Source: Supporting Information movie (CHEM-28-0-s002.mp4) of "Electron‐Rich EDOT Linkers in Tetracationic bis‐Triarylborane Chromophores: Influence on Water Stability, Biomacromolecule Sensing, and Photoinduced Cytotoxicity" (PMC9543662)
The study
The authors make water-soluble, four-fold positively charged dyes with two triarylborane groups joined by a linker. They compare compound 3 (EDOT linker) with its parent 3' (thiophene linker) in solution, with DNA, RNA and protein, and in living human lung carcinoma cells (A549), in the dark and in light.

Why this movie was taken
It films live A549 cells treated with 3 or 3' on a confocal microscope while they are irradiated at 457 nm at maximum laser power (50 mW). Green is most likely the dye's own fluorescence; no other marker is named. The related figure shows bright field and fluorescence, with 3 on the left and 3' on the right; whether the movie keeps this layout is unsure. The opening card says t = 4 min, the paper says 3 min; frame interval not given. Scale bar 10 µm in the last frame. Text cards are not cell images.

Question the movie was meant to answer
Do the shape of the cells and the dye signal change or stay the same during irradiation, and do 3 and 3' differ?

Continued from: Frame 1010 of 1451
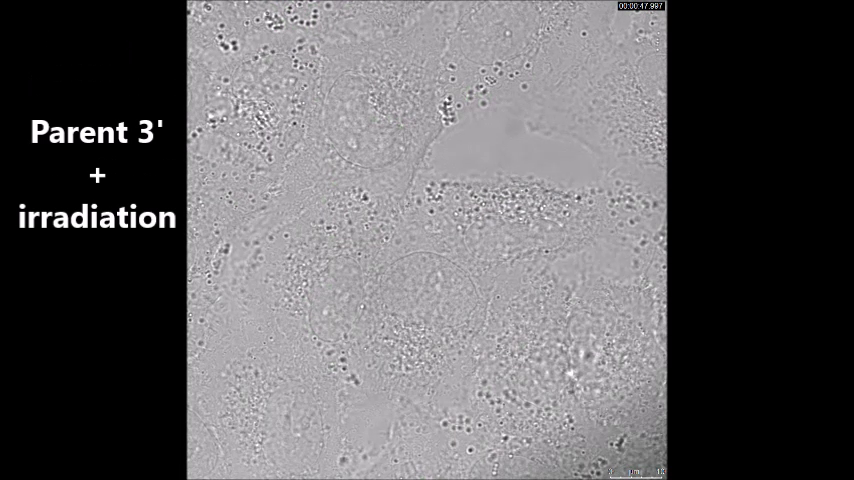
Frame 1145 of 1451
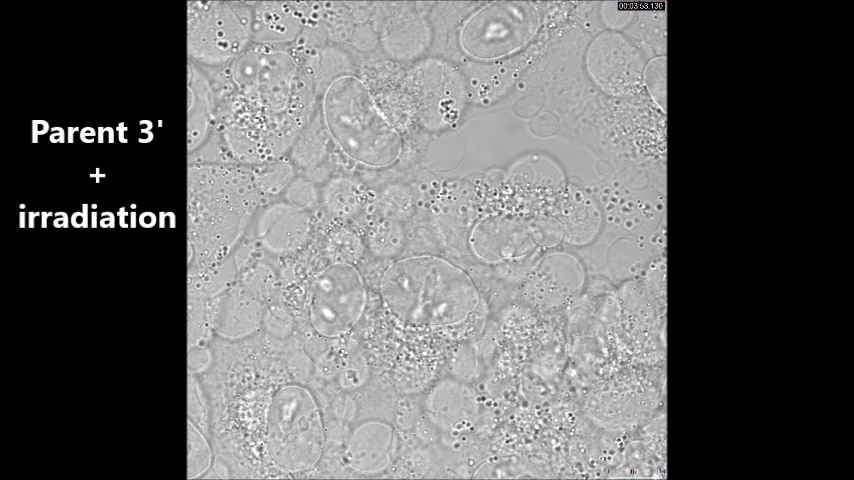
A549 cells with the parent dye 3' lose control of their surface across nearly the whole field, sooner than with compound 3. The first small round blebs rise beside dark granules by about 1:02, more follow by 1:22, and by 2:23 they crowd most cells; after that they mainly enlarge. With compound 3 the first bleb stood out only at about 2:07, so the swelling I suspected at 0:48 now looks real, and the order matches the MTT data. The clocks show one difference, however: this field was scanned every 6.9 s and the compound 3 field every 3.4 s, so the light doses may not match.

Followed blebs grow for a minute or two without the usual retraction, which suggests water entry through oxidised membrane and failed cortical repair. Some are clear, others hold granules, including the dark cluster beside the gap, so organelles are probably swept in. Late on, one or two near the granule-rich cell fade, through rupture, merging or focus.

Nuclei become sharply outlined with bright, probably nucleolar bodies. The upper-central nucleus becomes kidney-shaped as a granular organelle mass presses into one side; its length hardly changes, so this looks like indentation rather than condensation, and none fragments. This favours oncotic injury; death remains unproven.

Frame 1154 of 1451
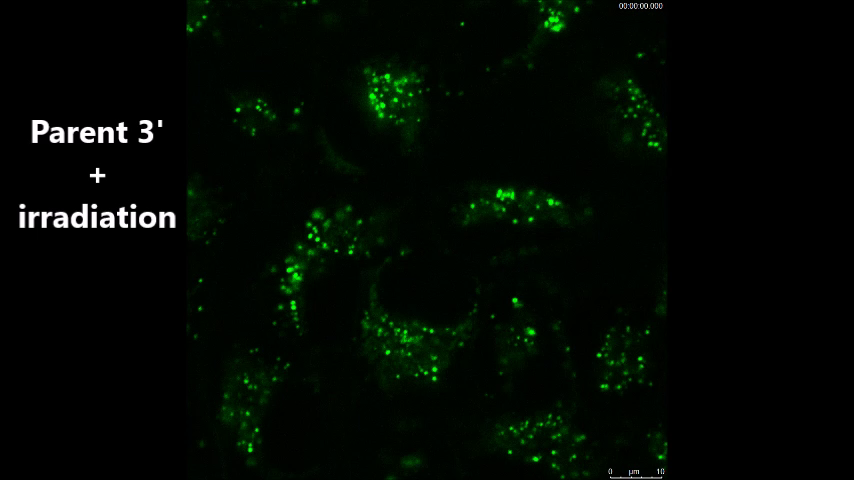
A549 cells start irradiation with 3' already packed in vesicle-like spots beside the nuclei, as with compound 3. The clock has restarted at 0:00, and the dark hollows match the central and granule-rich cells of the transmitted-light clip, so this is probably the same field before it blebbed, not the outcome. Endocytosis and trapping in endosomes or lysosomes again fit best, though no marker confirms it. Nuclei hold no visible dye, so a large initial nuclear DNA-bound pool seems unlikely, although quenched dye could be missed.

A weak haze surrounds some clusters, but cell borders carry only scattered faint traces, less obvious than with compound 3. If display settings match, a larger visible membrane pool does not explain why 3' injures cells sooner; more reactive oxygen per vesicle or greater uptake remain possible, but brightness alone cannot measure either. The dark granule cluster beside the gap has no clear counterpart here, so it is more likely lipid droplets or other organelles than dye stores, unless it moved.

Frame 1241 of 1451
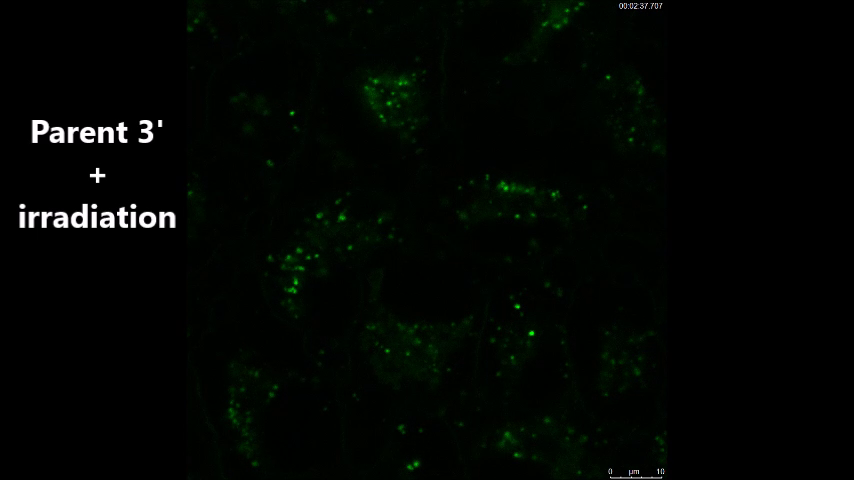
A549 cells with 3' lose dye signal from their vesicles after a short lag. The spots hold at 0:27, have lost about a quarter of their signal by 0:54 and about 60% by 1:22, and decline only slowly after about 1:50, near a third of the start. Compound 3 needed until about 2:35 for a similar loss. Fading here begins around when the nuclei sharpened and before the first blebs at about 1:02.

Bleaching explains most of this simply. In the central cell, crisp spots give way to weak points in a haze, so some vesicles may leak as their membranes oxidise, but the haze itself also halves, so released dye is not seen to build up. Swelling probably also shifts organelles through the focal plane: spots in the lowest cell sharpen as others fade, and a few beside the central cell stay bright.

Faint, thin lines emerge between cells from about 1:22. By about 1:48 small dark-centred rings join them where blebs stand at the same clock time in the transmitted-light clip, and they widen as those blebs grow. Some dye therefore lies in or on the bleb membrane while the bleb interior stays dark, so the membrane pool I called scattered is more extensive. Dye may redistribute there, or the membrane may have moved into focus. Nuclei stay dark, giving no sign that injury delivers visible dye to DNA.

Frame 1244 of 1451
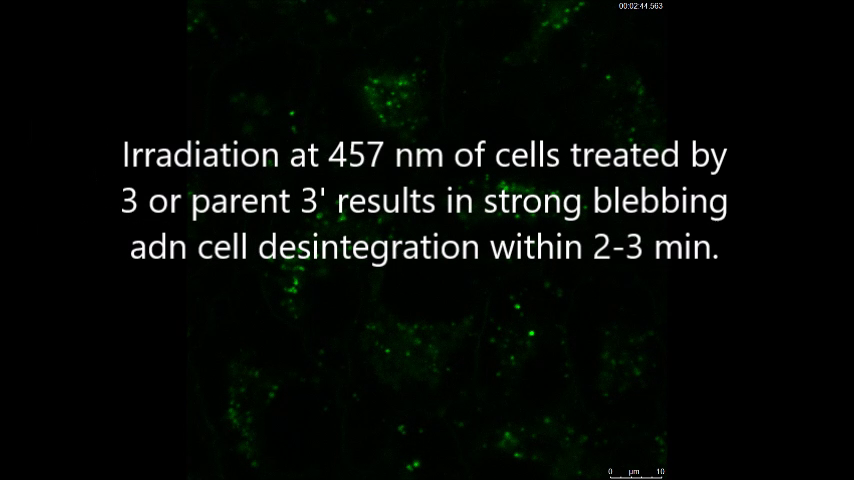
A549 cells with 3' keep their remaining dye in the same vesicle-like spots from 2:37 to 2:44, with no clear further fading, bursting or spread. The clusters still surround dark nuclei, and faint border lines persist. Seven seconds is too short to say whether dye loss has stopped, but most of it clearly came earlier, as slow bleaching or leakage would produce.

The authors' new caption describes strong blebbing and cell disintegration within 2-3 minutes for both dyes. The transmitted-light clips support the blebbing, and its timing. Disintegration goes further than the frames: cells swelled and lost surface order, yet nuclei did not fragment and dye-holding vesicles stayed grouped around them. Loss of membrane integrity is plausible, but would need a test such as entry of a dye that healthy cells exclude.

The caption also merges the two dyes, whereas the first blebs came at about 1:02 with 3' and 2:07 with 3. One field of each, scanned at different rates, cannot show how reproducible that difference is.

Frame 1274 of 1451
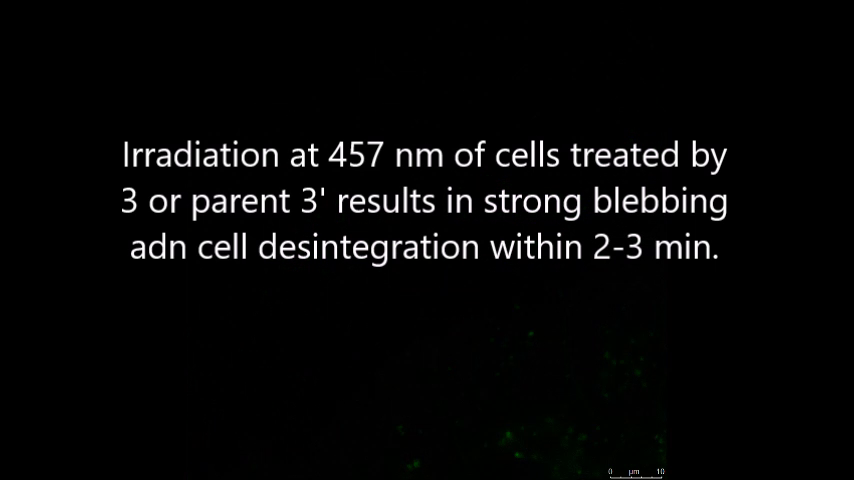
A549 cells with 3' still hold their remaining dye in distinct vesicle-like spots at about 3:05, some twenty seconds further into irradiation. The clusters beside the central and upper cells keep their positions and nearly their brightness, and nuclei stay dark. The signal that then disappears across the field is the clip's closing fade, not bleaching or dye release, so nothing after about 3:11 can be read as a response.

Dye loss has therefore slowed compared with the fading between about 0:54 and 2:37. Bleaching naturally slows as fewer intact molecules remain, and local oxygen depletion could slow it further; alternatively, the easily ruptured vesicles may already have leaked, leaving tougher ones. These cannot be separated here.

If the clocks match, the cells are heavily blebbed by now, yet many dye-holding compartments persist, as with compound 3. Surface injury with either dye thus does not appear to need wholesale vesicle rupture, although partial leakage could still contribute.

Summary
A549 cells take these four-fold cations into vesicle-like, probably endosomal or lysosomal, spots around dark nuclei, with some dye along their borders; related dyes in the same cells overlap best with a lysosome marker (PMC8518794). In the MTT charts, cells kept in the dark tolerate both dyes, but light removes metabolic activity in a dose- and time-dependent way, sooner with 3'. Excited dye probably makes reactive oxygen that oxidises membranes until water enters and membrane lifts off the actin cortex, though no frame measures this.

Under the 457 nm laser, untreated cells kept their shape to 3:18 while their granules moved about. Cells with 3 held until about 1:57, showed a first bleb by 2:07 and clear blebs by 2:18, and these enlarged, merged and spread to neighbours by 3:47. Cells with 3' showed sharper nuclei from about 0:27 to 0:48, first blebs by 1:02 and crowded blebs by 2:23. Dye spots faded most clearly after about 1:36 with 3 and from before 0:54 with 3', each to about a third, yet many persisted to about 3:00. Nuclei stayed free of visible dye and none fragmented, favouring oncotic injury, although death itself was not shown.

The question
The movie answers partly. Shape clearly changes with both dyes: cells bleb and swell (frames 707 and 791 for 3; 1010 and 1145 for 3'), while untreated cells do not (539). Dye signal also changes, by fading: the spots dim but stay around the nuclei, without visible entry into them (818 to 983 for 3; 1154 to 1274 for 3'). The haze around them never brightens, so mass release is not seen, but bleaching, slow leakage and focus shift cannot be fully separated.

The dyes differ in timing, with 3' blebbing and fading sooner, as the MTT charts (194 to 395) would predict. However, there is one field per dye, doses are not given for the clips, and the 3' field was scanned every 6.9 s against 3.4 s for 3, so equal exposure is not assured. "Disintegration" is not shown.

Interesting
1. The cell surface fails while many dye-holding vesicles remain distinct, and with 3' dye outlines growing blebs as dark-centred rings. Dye in the plasma membrane could injure it directly, without wholesale vesicle rupture. Fairly sure of the observation, unsure of the cause. Test: galectin-3 or LysoTracker for rupture and a lipid-peroxidation probe, imaged with a membrane marker; wash out or strip surface dye before irradiation.

2. Followed blebs grow for a minute or more without visible retraction, and some hold granules, whereas healthy blebs stop expanding after 10 to 30 s (PMC4632591). This suggests failed actomyosin repair and water entry. Fairly sure of the growth, less of the mechanism. Test: LifeAct and myosin reporters, propidium iodide entry, and osmotic protection with sucrose or polyethylene glycol.

3. Granules in dye-treated cells are nearly still: about one in six moves 0.4 µm or more within 7 s in untreated cells, almost none with 3 and about one in twenty with 3'. With 3 this precedes the blebs. Transport may stop very early through light damage, through the dye itself, or because the cells were cooler. Sure of the difference between these fields, unsure of the cause. Test: track organelles in dye-treated cells before and during light at controlled temperature, with an ATP reporter and a tubulin marker.

